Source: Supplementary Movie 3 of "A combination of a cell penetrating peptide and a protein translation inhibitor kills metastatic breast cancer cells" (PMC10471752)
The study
The authors apply a cell penetrating peptide, NAF-1 44-67, derived from a human mitochondrial/ER membrane protein, to several human breast epithelial cell lines, alone or with the protein synthesis inhibitor cycloheximide, and compare cell survival, cell structure and peptide entry.

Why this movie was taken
It is one of three movies of untreated cells, one per cell line (MCF-10A, MDA-MB-231, MDA-MB-157). This one shows MDA-MB-157, a human metastatic triple-negative breast cancer line, with no peptide and no cycloheximide. Live cells in culture at 37 °C and 5% CO2 were imaged with an automated microscope; the grey image is phase contrast according to the methods. No dye is listed for this movie. Other movies in the set contain propidium iodide, used to measure cell death; whether any red signal here is that dye is not stated. Single panel. The printed clock (h:min:s) runs from 0:00:00 to about 19:47. The methods give 5 min intervals for such time lapses. Scale bar 100 µm.

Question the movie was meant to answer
What do untreated cells of this line look like, and how do their position, outline, extensions and visible contents behave over time?

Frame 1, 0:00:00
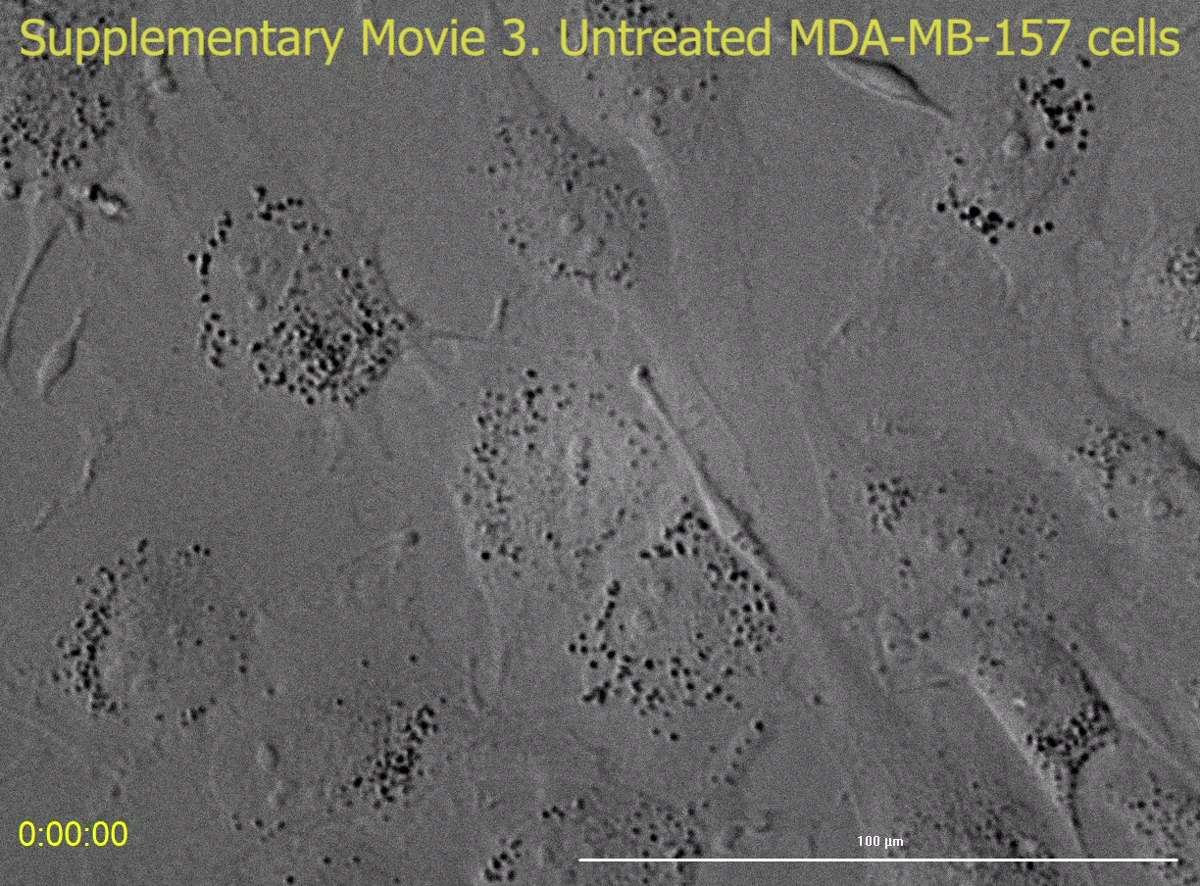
These MDA-MB-157 cells are spread and attached, and nothing here suggests widespread death: there are no rounded, blebbing cells, and nuclei with prominent nucleoli remain visible in several flat bodies. The line is triple-negative and mesenchymal-like. In such cells, actin polymerisation pushes thin lamellae forward, adhesions grip the substrate, and myosin contraction pulls the rear in, often leaving long tails.

The cells are so thin that many borders barely show, and their contents reveal them best. Dark, round granules about 1–2 µm across ring the nucleus or gather on one side of it, leaving the nuclear area and outer lamella relatively clear. They are probably lipid droplets or late endosomes and lysosomes, organelles that motors can move along microtubules; without a dye, phase contrast cannot tell these apart. Their load differs greatly between neighbours, so the population is heterogeneous.

Some cells are polarised: one near the centre extends a straight process tens of micrometres long with a swollen tip, and another tapers to a narrow tail. Whether these are advancing or retracting cannot be judged from one frame. Small, isolated spindle-shaped bodies may be cell fragments or shed tails.

With neither peptide nor cycloheximide, the movie tests how much movement, reshaping and granule traffic is normal for this line.

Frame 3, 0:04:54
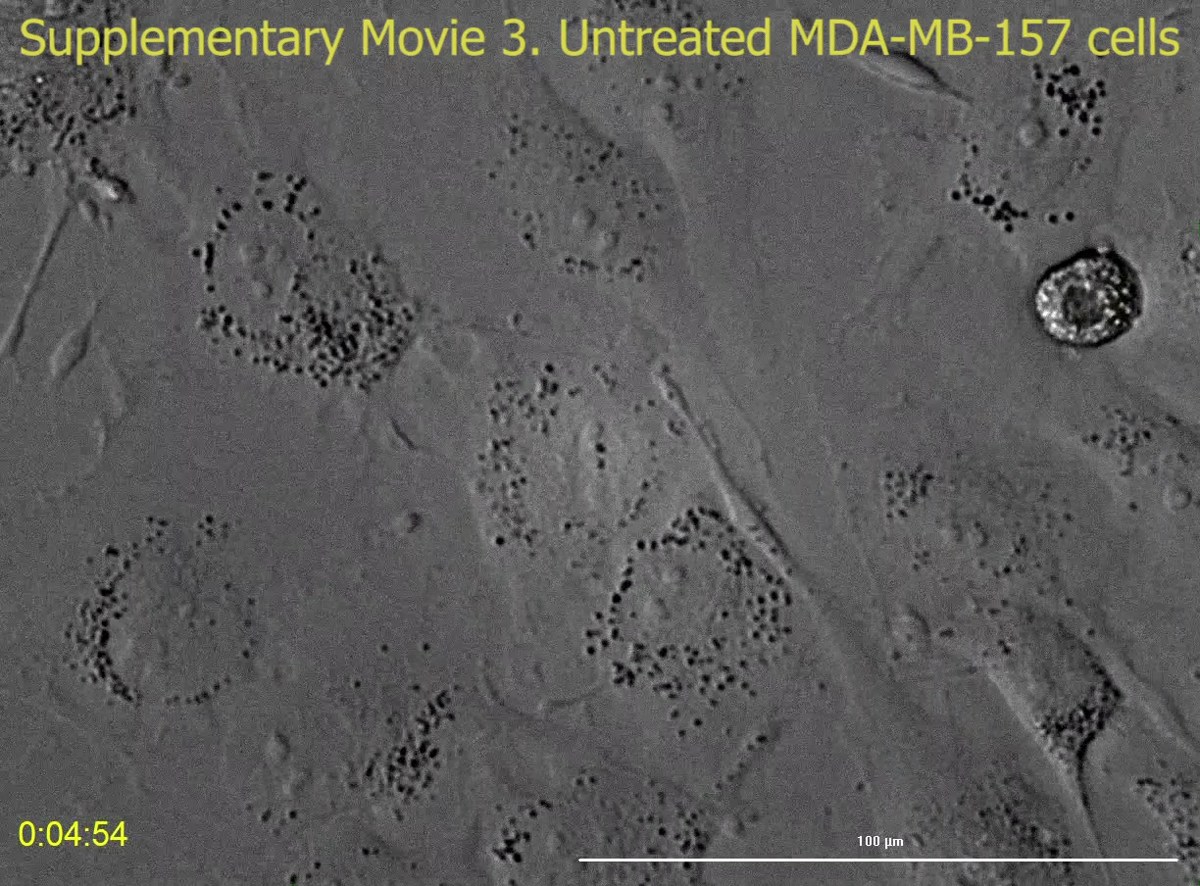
The attached cells hold their shape over these five minutes while some of their granules rearrange. In the granule-rich cell at upper left, a column beside the nucleus has become a curved row running into the main cluster, and the lower-left cell's granules now trace more of the nuclear border. A compact cluster in a cell on the right barely changes, so traffic differs between cells. Motor-driven transport along microtubules is likely, but cytoplasmic flow could contribute.

The cells' shared shift of a few micrometres is probably stage drift, not migration. The long central process keeps roughly its length, but its swollen tip is no longer distinct; it may have flattened or left focus.

A rounded, coarsely granular cell about 17 µm across has appeared over a region where no cell body was visible. It probably drifted in rather than rounding up there, since the spread cells nearby remain. It could be dead or simply detached; its appearance alone cannot decide.

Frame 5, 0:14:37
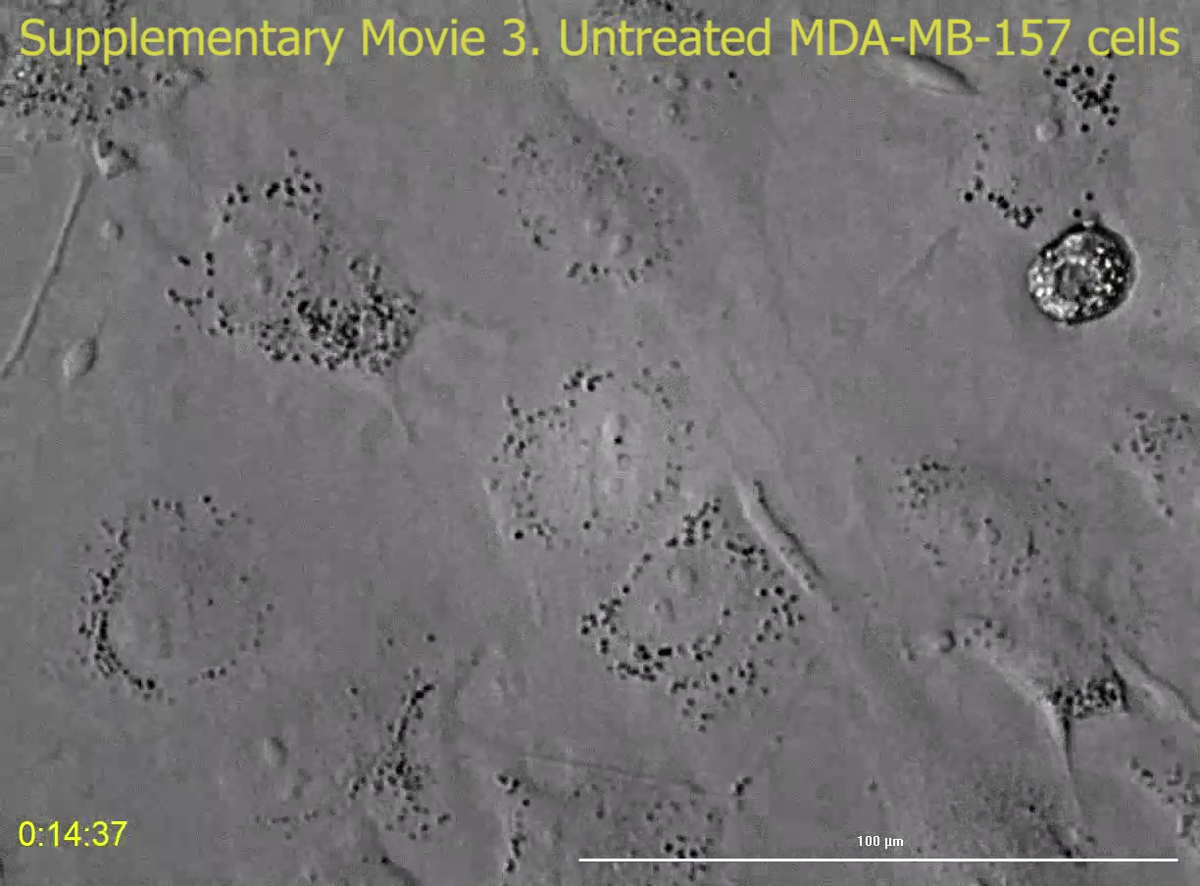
The central polarised cell is now pulling in its long process. The visible process shortens from about 44 to 38 µm, then to roughly 21 µm; most of the loss falls in the last five minutes. Its free end moves toward the base while the remaining part stays straight and looks blunter. That suggests adhesions at the tip gave way and actomyosin tension drew the process in, although partial loss of focus could exaggerate the shortening.

The tailed cell at lower right also reshapes. Its granules collect into a compact band behind a concave edge, and its tail stays extended, as expected if contraction pulls between points still attached.

Granule traffic continues: some granules in the upper-left cell move outward from the nucleus while its main cluster stays put, and those in the central cell more evenly encircle the nucleus. The rounded cell shifts about 5 µm relative to its neighbours without spreading, which supports loose attachment but does not settle whether it is alive.

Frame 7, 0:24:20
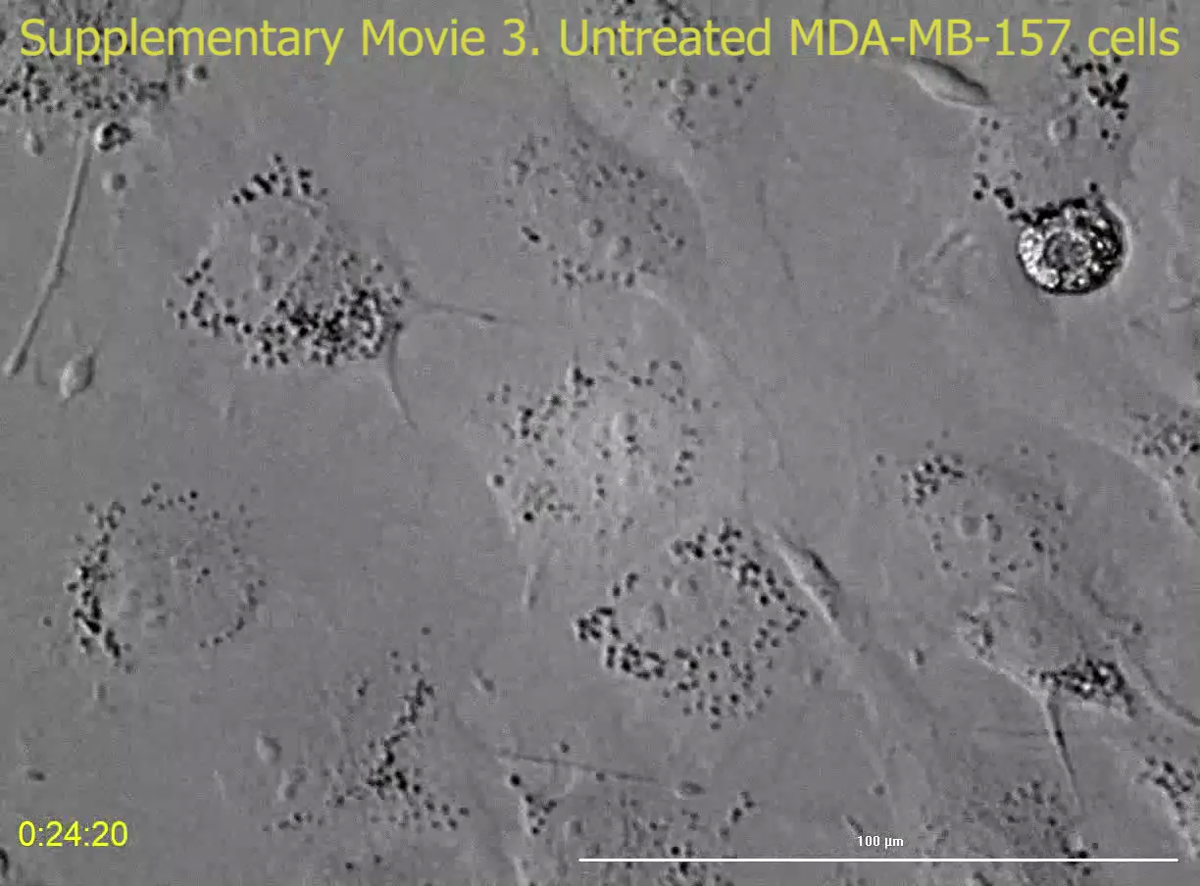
The central cell keeps shortening its process, but more slowly. The visible part goes from about 21 to 17 µm, its free end moves toward the base, and the remainder thickens into a spindle. The cell is probably taking the withdrawn cytoplasm back while actomyosin tension persists.

Just below it, the granule-rich cell rearranges its cargo: a fairly even perinuclear ring becomes dense bands on two sides, with granules drawn back from the top. Local contraction and transport along microtubules could both contribute. The upper-left cell tapers toward two thin strands, probably retraction fibres still attached to the substrate; sharper focus makes them clearer, so they need not be new. The lower-right cell keeps its tail and compact granule band.

The rounded cell moves about 6 µm toward its flat neighbour and now overlaps its granules in projection, still without spreading. This could be passive carriage or drifting; nothing shows engulfment.

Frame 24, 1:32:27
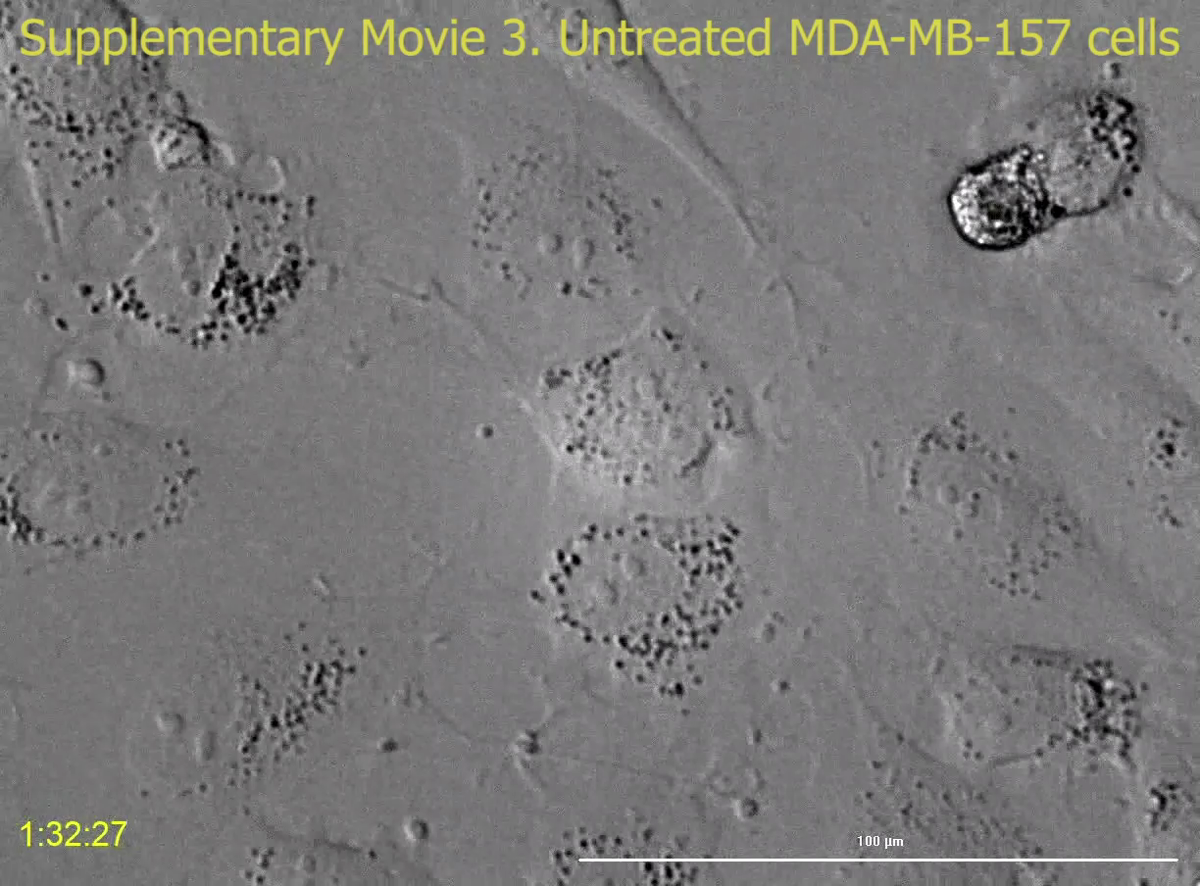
Over this hour the attached cells reshape and some move. The central spindle, the long process at far left and the lower-right cell's tail are gone; they do not return when focus sharpens, so retraction is likely. At the top, a broad, faint lamella narrows into a tapered body with a thin trailing strand, as expected when actomyosin tension outlasts most adhesions. The left-hand cell moves roughly 10–15 µm relative to its neighbours, and its granules shift from a side band to an arc beneath the nucleus.

The rounded cell stays with its neighbour throughout and deforms against it, so attachment now seems likelier than passive drifting. The neighbour contracts from a flat sheet into a compact oval with a sharp edge, mostly in the last 15 minutes, its granules packed away from the contact. Detachment, mitotic rounding or an early engulfment attempt could each explain this; no enclosure or chromosomes are visible.

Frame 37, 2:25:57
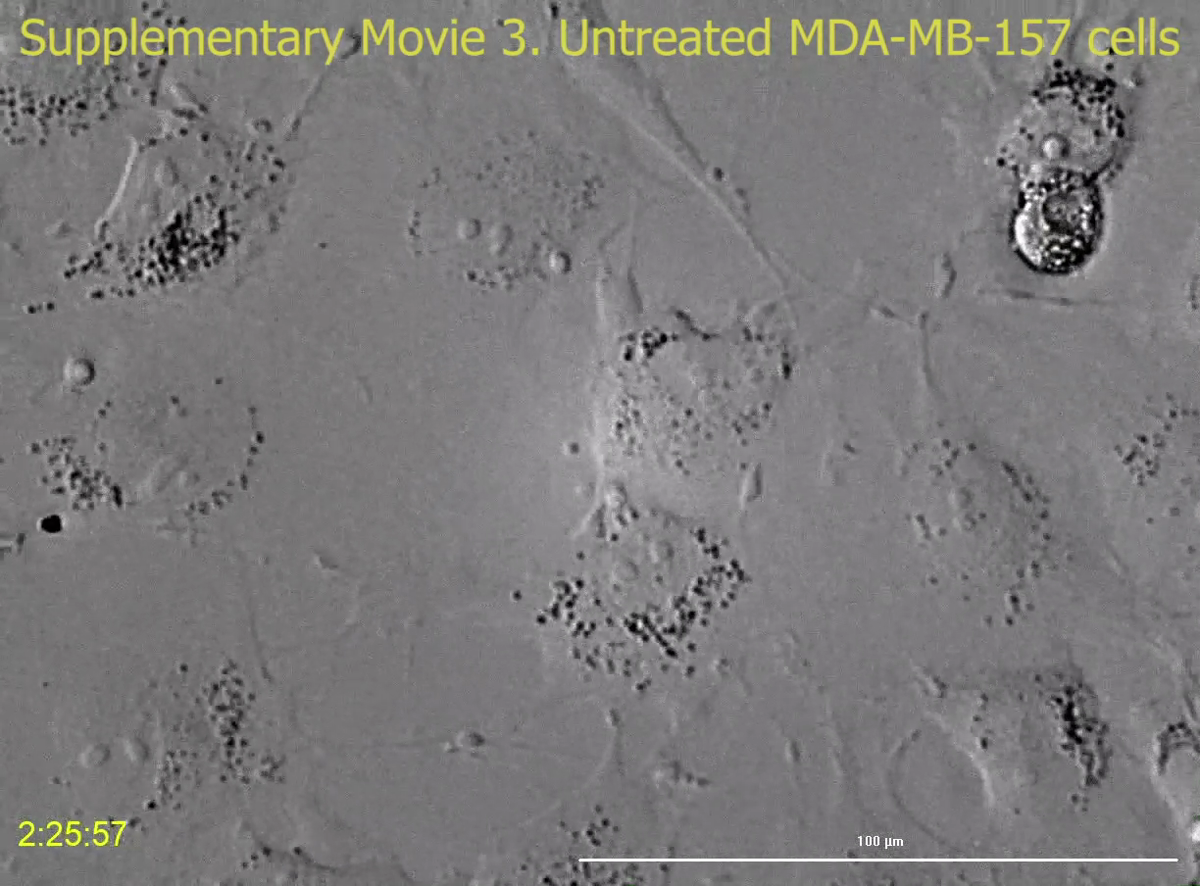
The flat cells are now crawling, not only reshaping. Judged by their nucleoli, the left-hand cell and the upper-middle cell each travel roughly 15 µm, in opposite directions, which stage drift cannot produce. Actin-driven protrusion coupled to rear contraction probably powers this. They move individually, as expected for a mesenchymal-like line.

Extensions turn over faster than cell bodies. Beside the central cell, a triangular extension is present by 2:01 and gone by 2:16; another narrow one stands at its upper left by 2:26. Thin strands from the top cell's tail and the right-hand granular cell now nearly meet, perhaps as protrusions or retraction fibres. The lower central cell shifts its granules from a ring into a lower arc.

The rounded cell pivots about 10 µm around its compact neighbour without separating, which supports adhesion. The round area inside it, visible since it arrived, persists: perhaps its nucleus or a vacuole. The neighbour neither divides nor encloses it, and a nucleolus-like spot is visible, weakening the case for mitosis.

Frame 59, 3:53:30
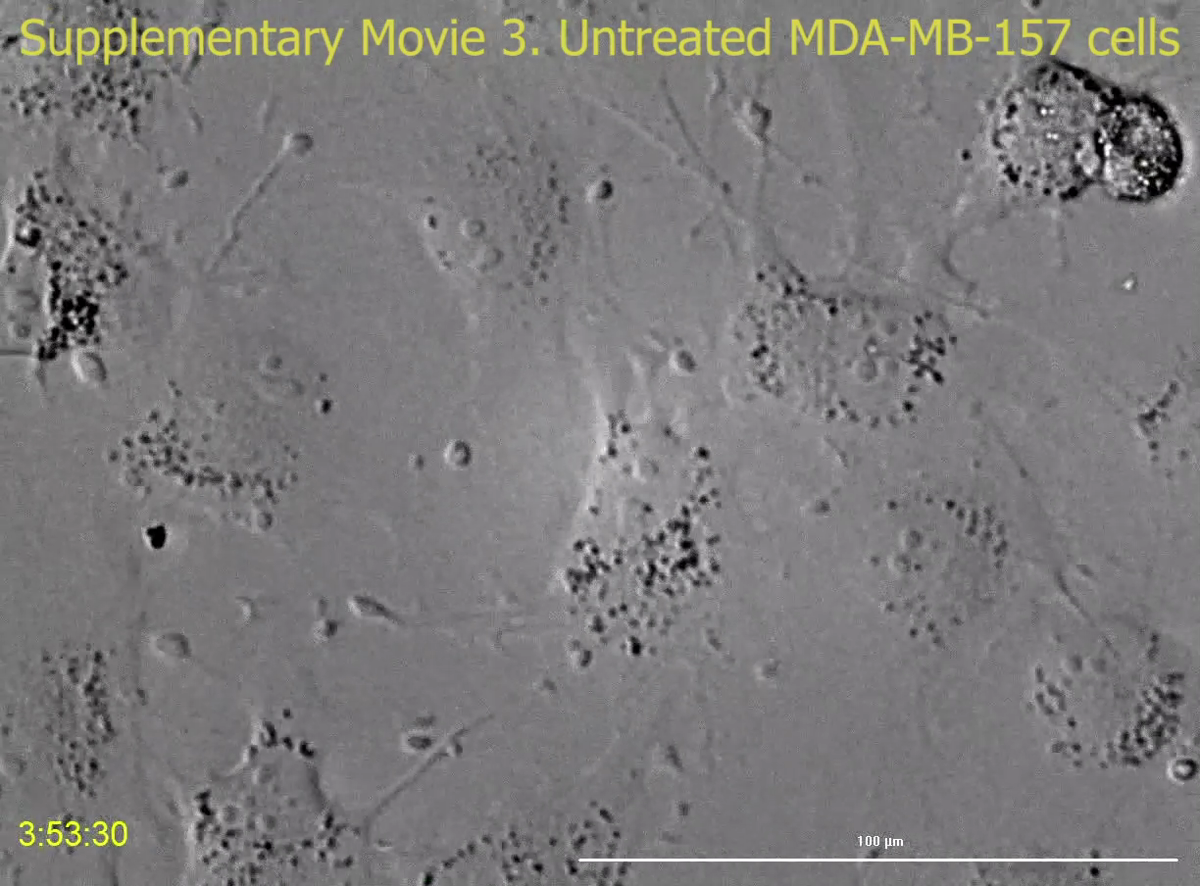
The central granular cell now completes a migration sequence that earlier notes caught only in parts. By 2:50 it has sent a granule-filled arm toward the upper right, and the edge between its anchored corners bows inward, probably under actomyosin tension. That edge persists at 3:09, then disappears as the cell body moves over that side. The cell ends about 25 µm away, with most of the shift after 3:09, so it advances in bursts. The lower-left cell moves about 20 µm more steadily, and the upper-left cell moves similarly while compacting. The lower-right tailed cell leaves the field; the granular cell now there came from the right edge.

The rounded cell swings from beneath its neighbour to its side, staying in contact and unspread. The neighbour partly flattens at 3:09 and rounds again by 3:24, with neither division nor enclosure. Repeated contraction or weakened attachment now fits better than mitosis, and engulfment remains unsupported.

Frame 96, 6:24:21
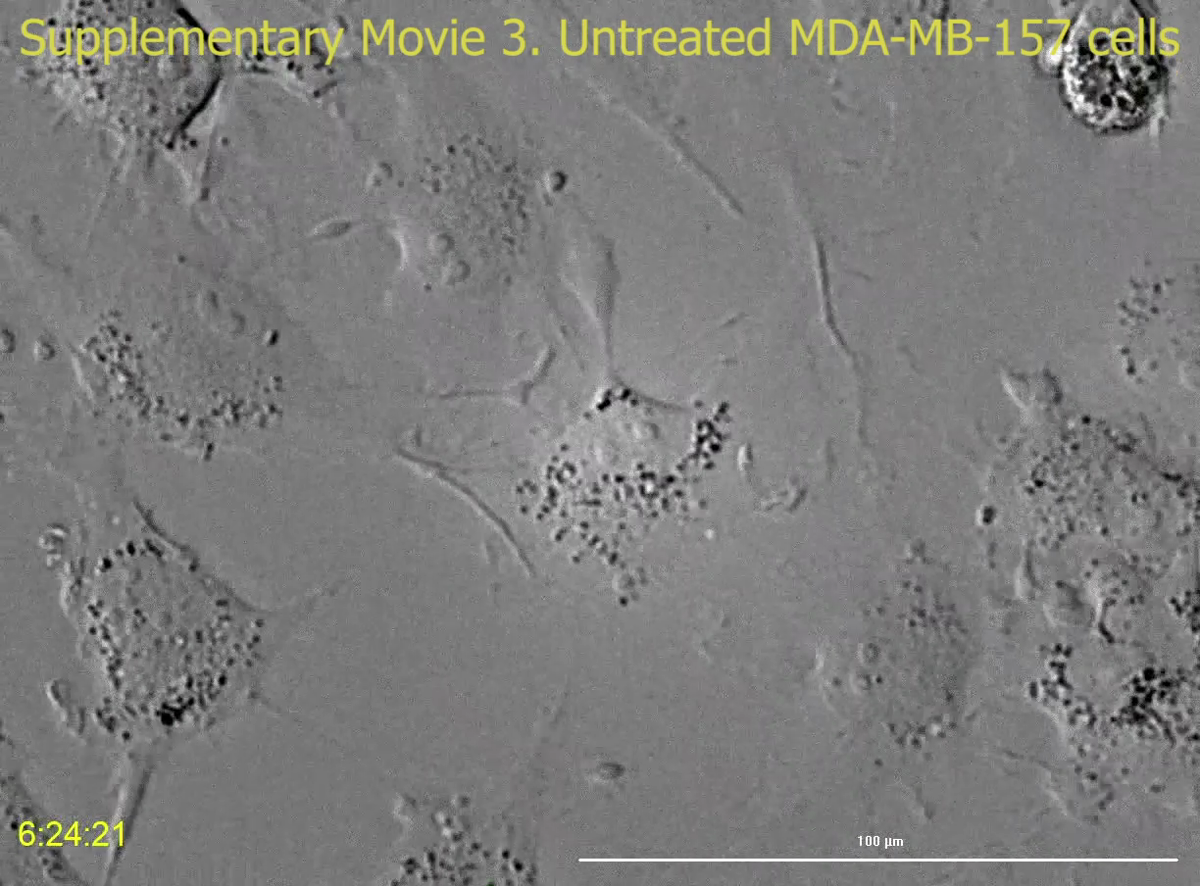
The compact cell beside the rounded one now divides. By 4:18 it has rounded up afresh into a smooth sphere beside a few small blebs or fragments, and by 4:42 it is about 21 µm across. Still a sphere at 5:02, it has lengthened to roughly 26 µm and gained a waist by 5:07, as expected when spindle elongation is followed by an actomyosin ring tightening at the equator. By 5:16 only a narrow neck joins two lobes, and by 5:36 two smaller bodies remain, one still touching the rounded cell. Chromosomes are never clearly visible and the daughters soon overlap the field edge, so their respreading cannot be followed.

The granular cell that moved off the centre earlier travels about 45 µm toward the lower right, contracting and spreading again on the way. A long strand meets its trailing corner at 5:36, then remains behind: probably a shed retraction fibre, possibly another cell's process. A different granular cell, which entered from the lower margin, climbs some 35 µm and grows a tail; from 5:36 it carries an opaque particle at its lower edge, stuck there or taken up. The cell now at the centre stays near its place, its upper edge drawn inward between anchored corners. Growth and migration thus coexist in this untreated culture.

